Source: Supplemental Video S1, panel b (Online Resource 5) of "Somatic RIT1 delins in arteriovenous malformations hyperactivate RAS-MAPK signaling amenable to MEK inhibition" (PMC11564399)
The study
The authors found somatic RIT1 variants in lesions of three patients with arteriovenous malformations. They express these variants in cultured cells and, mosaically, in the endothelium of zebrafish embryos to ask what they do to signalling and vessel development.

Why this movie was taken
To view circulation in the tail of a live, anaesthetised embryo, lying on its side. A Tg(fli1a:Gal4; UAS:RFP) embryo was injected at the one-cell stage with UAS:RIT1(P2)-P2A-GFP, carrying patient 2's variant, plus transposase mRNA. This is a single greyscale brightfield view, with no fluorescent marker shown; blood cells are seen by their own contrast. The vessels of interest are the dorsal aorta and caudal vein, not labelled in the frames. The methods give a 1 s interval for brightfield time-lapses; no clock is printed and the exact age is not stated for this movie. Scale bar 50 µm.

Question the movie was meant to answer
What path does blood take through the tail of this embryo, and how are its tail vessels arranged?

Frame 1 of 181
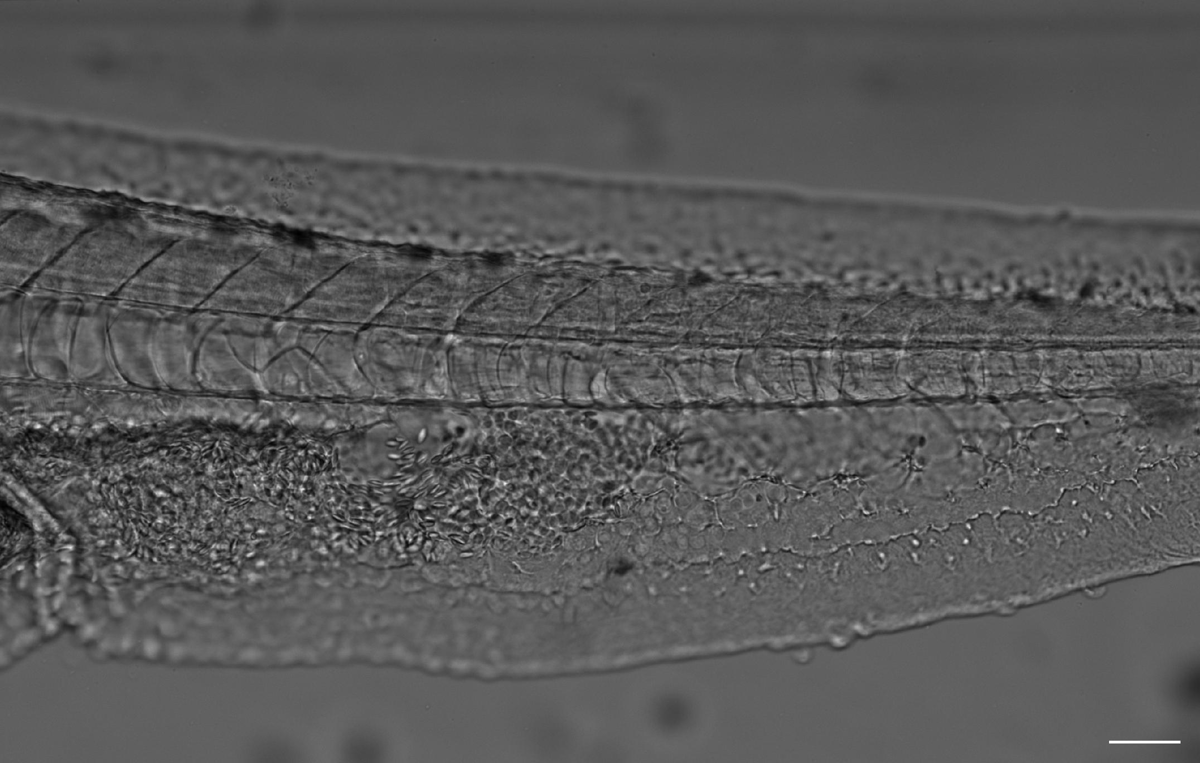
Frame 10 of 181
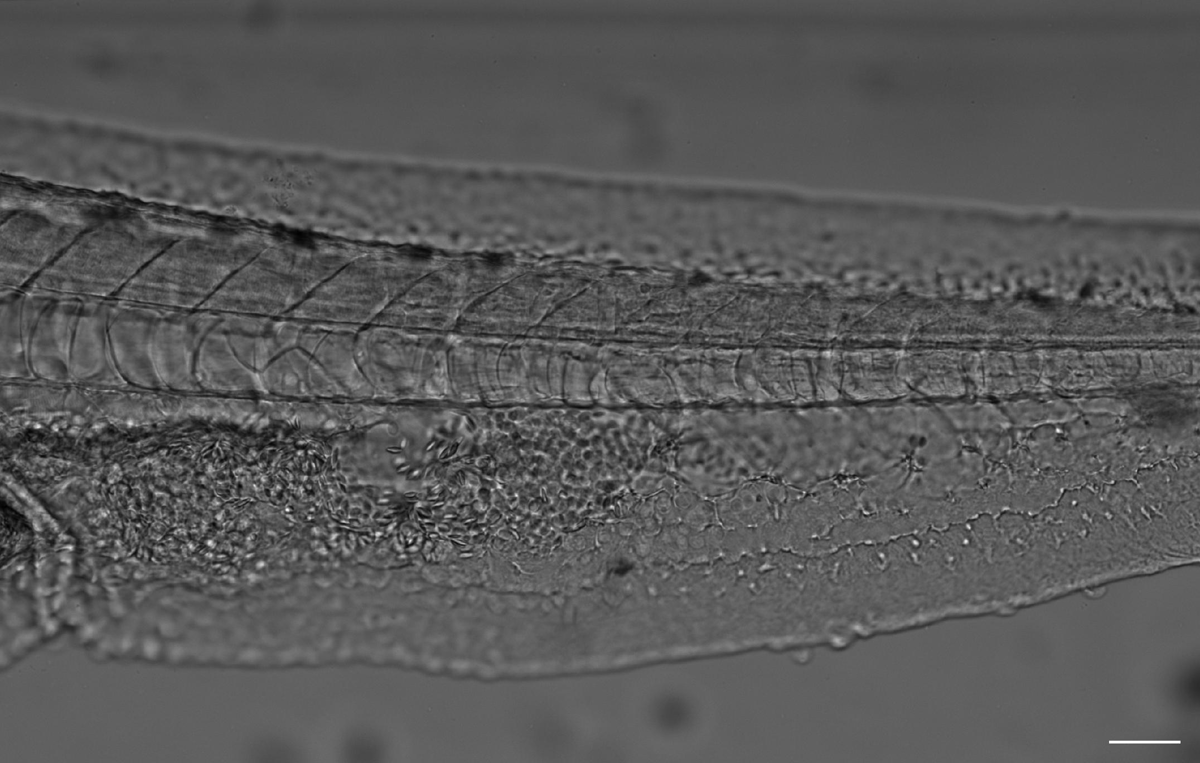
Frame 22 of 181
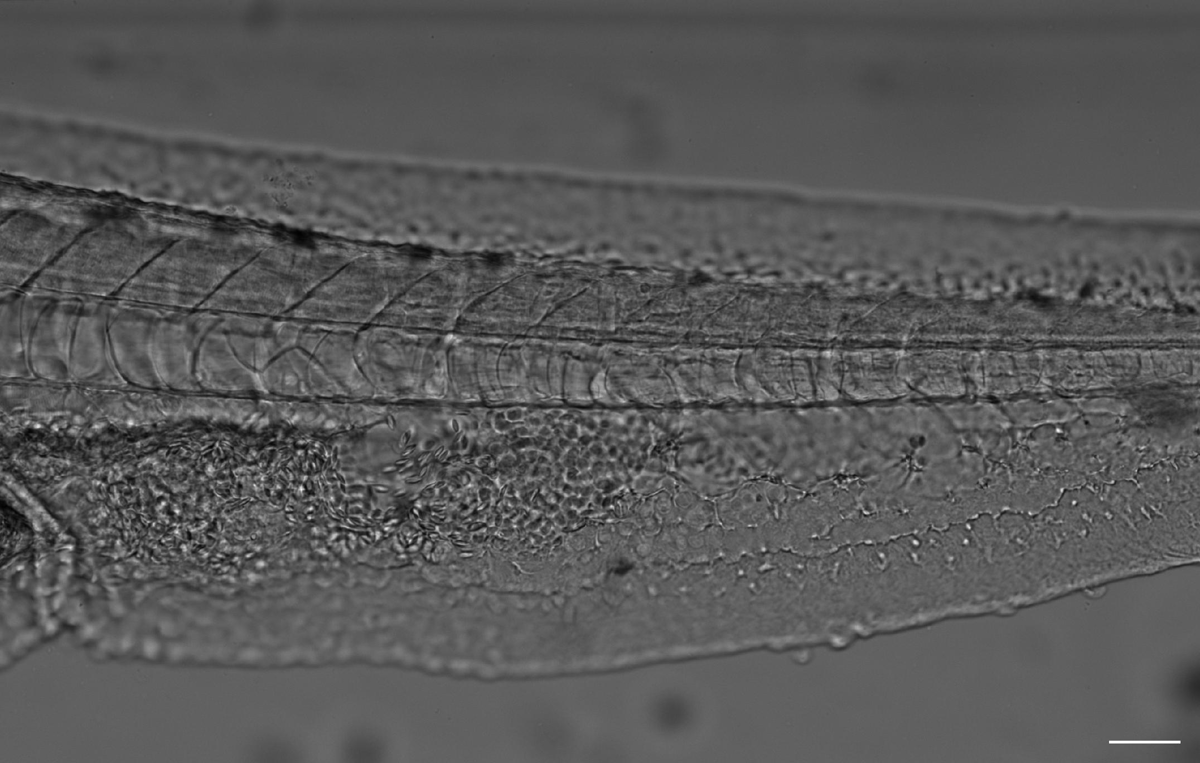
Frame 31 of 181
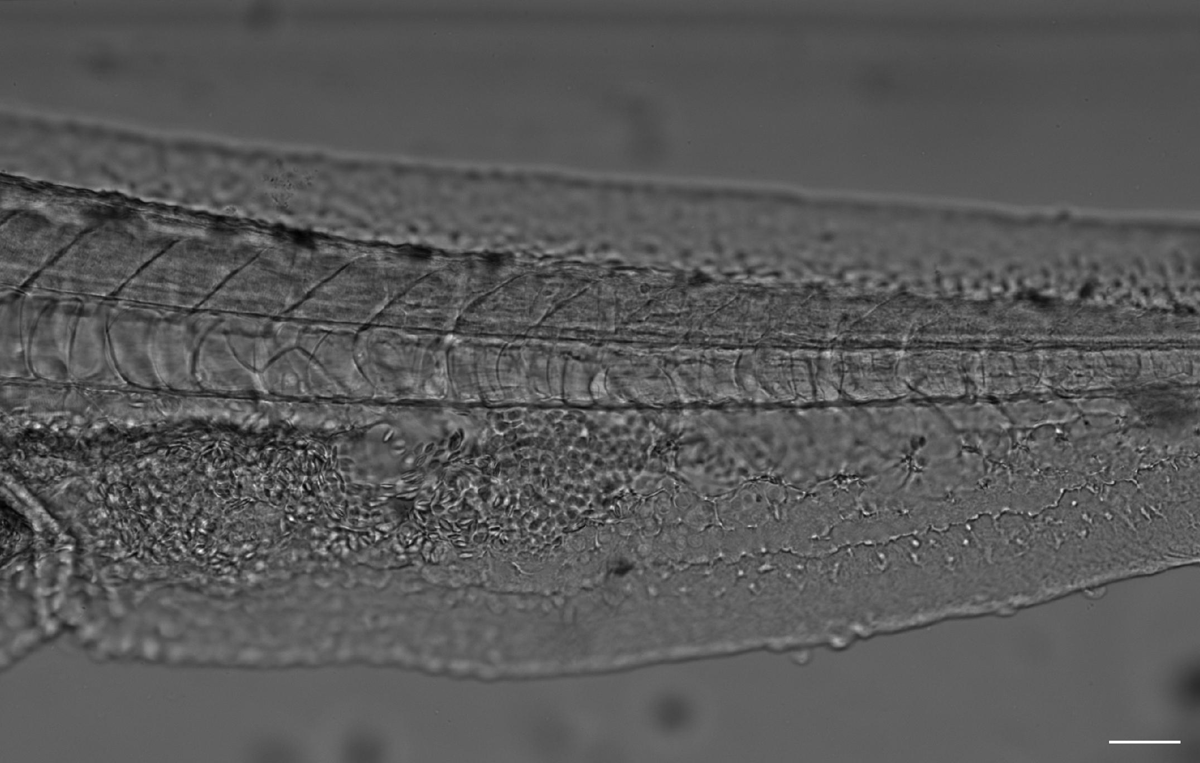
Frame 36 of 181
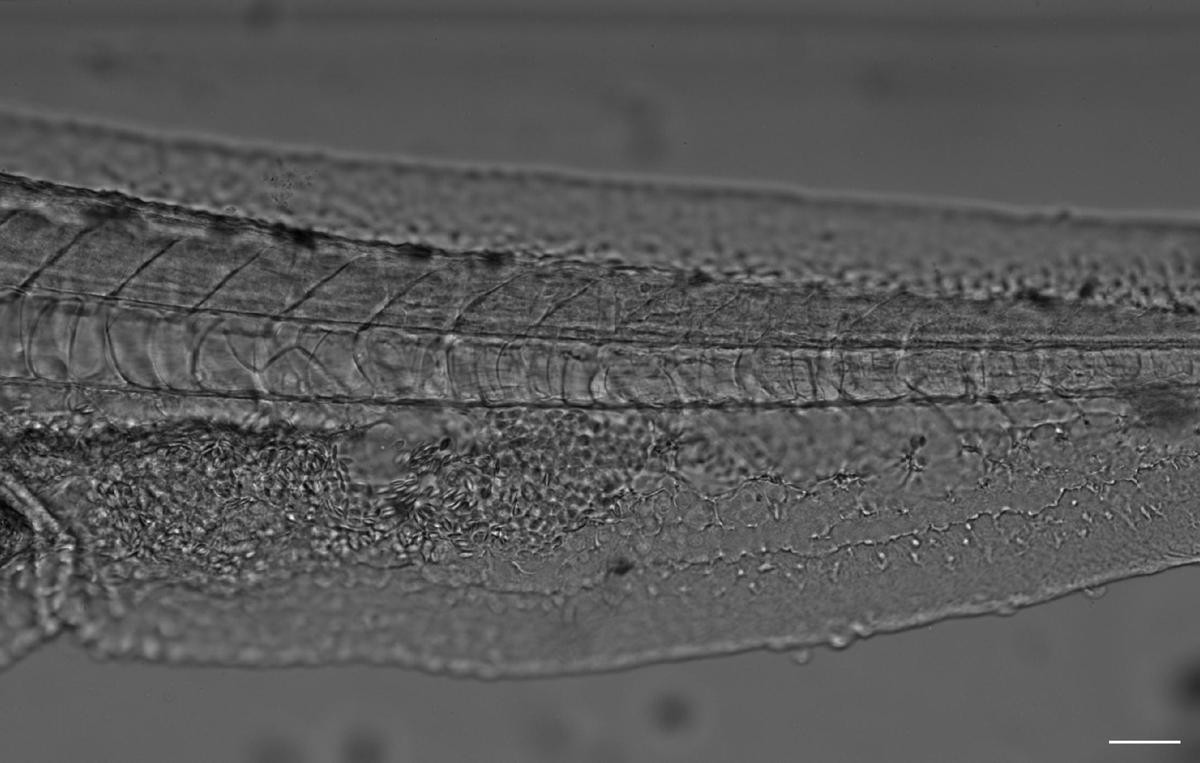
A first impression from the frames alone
A jam of packed erythrocytes appears to grow upstream, toward the opening. At the start, edge-on slender cells fill the space tailward of the pocket and dark knot, and the rounded mosaic begins farther tailward. By about frames 83-114 the mosaic reaches nearly to the knot and the pocket's tailward edge, an advance of a few tens of micrometres, and it then holds. The far intersegmental vessel stalls first, then the tailward side of the bend, then the nearer vessel, so loss of flow also moves from far to near. Inference: stalled erythrocytes accumulate behind a blocked outlet and extend the jam upstream, so the flow pattern of a shunt may reshape itself within minutes by packing, without vessel remodelling. Falling drive pressure could give a similar order.

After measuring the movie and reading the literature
Blood cells slow and pack beyond tail shunt
In one zebrafish embryo whose artery short-circuits into its tail vein, blood cells in the sac beyond the short circuit crept tailward and slowed over three minutes while its two visible exit vessels lost cell traffic one after the other, but whether packing caused this is untested.

The tests that would decide the cause are missing. The heart was not filmed, cell density and depth were not measured, and only one embryo of this kind has a usable time-lapse. Two stand-ins for drive fell before the first exit closed: the pulse of the packed cells (0.68 to about 0.5 px) and cells at the inlet (15% to 12.5%). The pulse then recovered until frame 135.

What is seen is this. The aorta opens into the tail vein, and most blood turns headward. Beyond the bend lies a wide sac of red cells with two visible exits into intersegmental vessels. In the sac's lower half, cells lose motion over minutes. The limit of clear motion shifts headward by 42 um by frames 76-90 at one threshold, less and later at another, with a reversal in between, and motion fades again after frame 135. Static tissue stays near zero.

In the upper half the apparent advance is not a jam. Around frames 91-110 the pocket empties and becomes clear fluid, with moving-cell occupancy falling from 26% to under 3%. So a headward motion limit is found in one row of two.

The packed cells were there from frame 1. They creep tailward by up to 10 um, slowing with time and fading toward the far end, although one window at the headward edge shows no creep. This fits cells pressed against a closed end. The creep does not change when the far exit stops.

Both of the two exits lose traffic, the far one near frame 40, the near one at frames 95-108, each with rare later cells; the far one had paused once before. A headward vessel picks up at frame 68. The region therefore does not stop all at once. No plug is visible at the far exit, and the near exit looks starved rather than sealed.

Packing in a near-dead-end sac is my leading reading, at about 45%; falling supply is close behind at 35%; settling or depth effects follow. That packing closed exits or redirected flow is untested.

The control flows steadily. The other shunted embryo with labelled cells has too few frames. So 0 of 3 movies repeat the change.

The source already reports sedimented cells beyond the shunt and poor intersegmental flow in another embryo. Trapped erythrocytes in a dilated tail plexus are known in ccm2 mosaics. What remains new is a three-minute course in one embryo, of modest interest.

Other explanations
(1) Falling cell supply or heart output, about 35%. FOR: inlet-lip occupancy 15% to about 6%, already falling before f40; pack pulsation dropped from 0.68 to 0.44-0.52 px before and around the far stop, and again after f135. AGAINST: pulsation returned to 0.61-0.69 during f61-135, when the near outlet failed; headward aorta/vessel traffic rose from f68. One-second sampling aliases the heartbeat, and closed outlets would also lower inlet flux.
(2) Settling onto the lower side, or slender and rounded cells at different depths, about 15% as the main cause. FOR: rounded outlines fit cells lying flat; the source invokes sedimentation in another embryo; one focal plane. AGAINST: settling alone does not predict axial creep fading toward the tail.
(3) Clotting or aggregation, about 5%: pack still pulses and rearranges; no test.
(4) Drift or repeated frames as cause: excluded for the main changes.

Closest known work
Nearest: PMC11564399 itself (passages and supplement opened): same lesion, distal sedimented cells, impaired intersegmental flow; left as new is only the time course in one embryo. PMC8175082 (passages opened): mosaic ccm2 zebrafish, dilated tail plexus with trapped erythrocytes and slow flow behind pillars; needs heartbeat and erythrocytes; differs in cause, no shunt, no motion limit followed. PMC5747476 (opening passages): cells entering fine trunk vessels alter resistance and redistribute cells in normal embryos; no stasis. PMC8594921 (passages): erythrocyte clots in smarca5 mutants; aggregation. Abstract only, not opened: PMC4916426, PMC6035199, PMC4980593 (clogging), PMC10721208. The rasa1 zebrafish study cited by the source was not found.

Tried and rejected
Coherence as slender-versus-rounded front, and texture contrast of the pack: no clean front or clear change in the pack. Vein PIV: about -0.1 to -0.3 px per frame, implausibly small because cells outrun 1 s sampling, not used. Aorta decorrelation: weak and erratic. Upper-row motion limit as jam advance: rejected, area goes clear. Plug at the far outlet: none seen at f30-57. Earlier statement that pulsation argues clearly against falling drive: withdrawn, since it fell before f40. 'Compaction': reduced to creep with a gradient, because density was not measured and x=480 shows no creep.

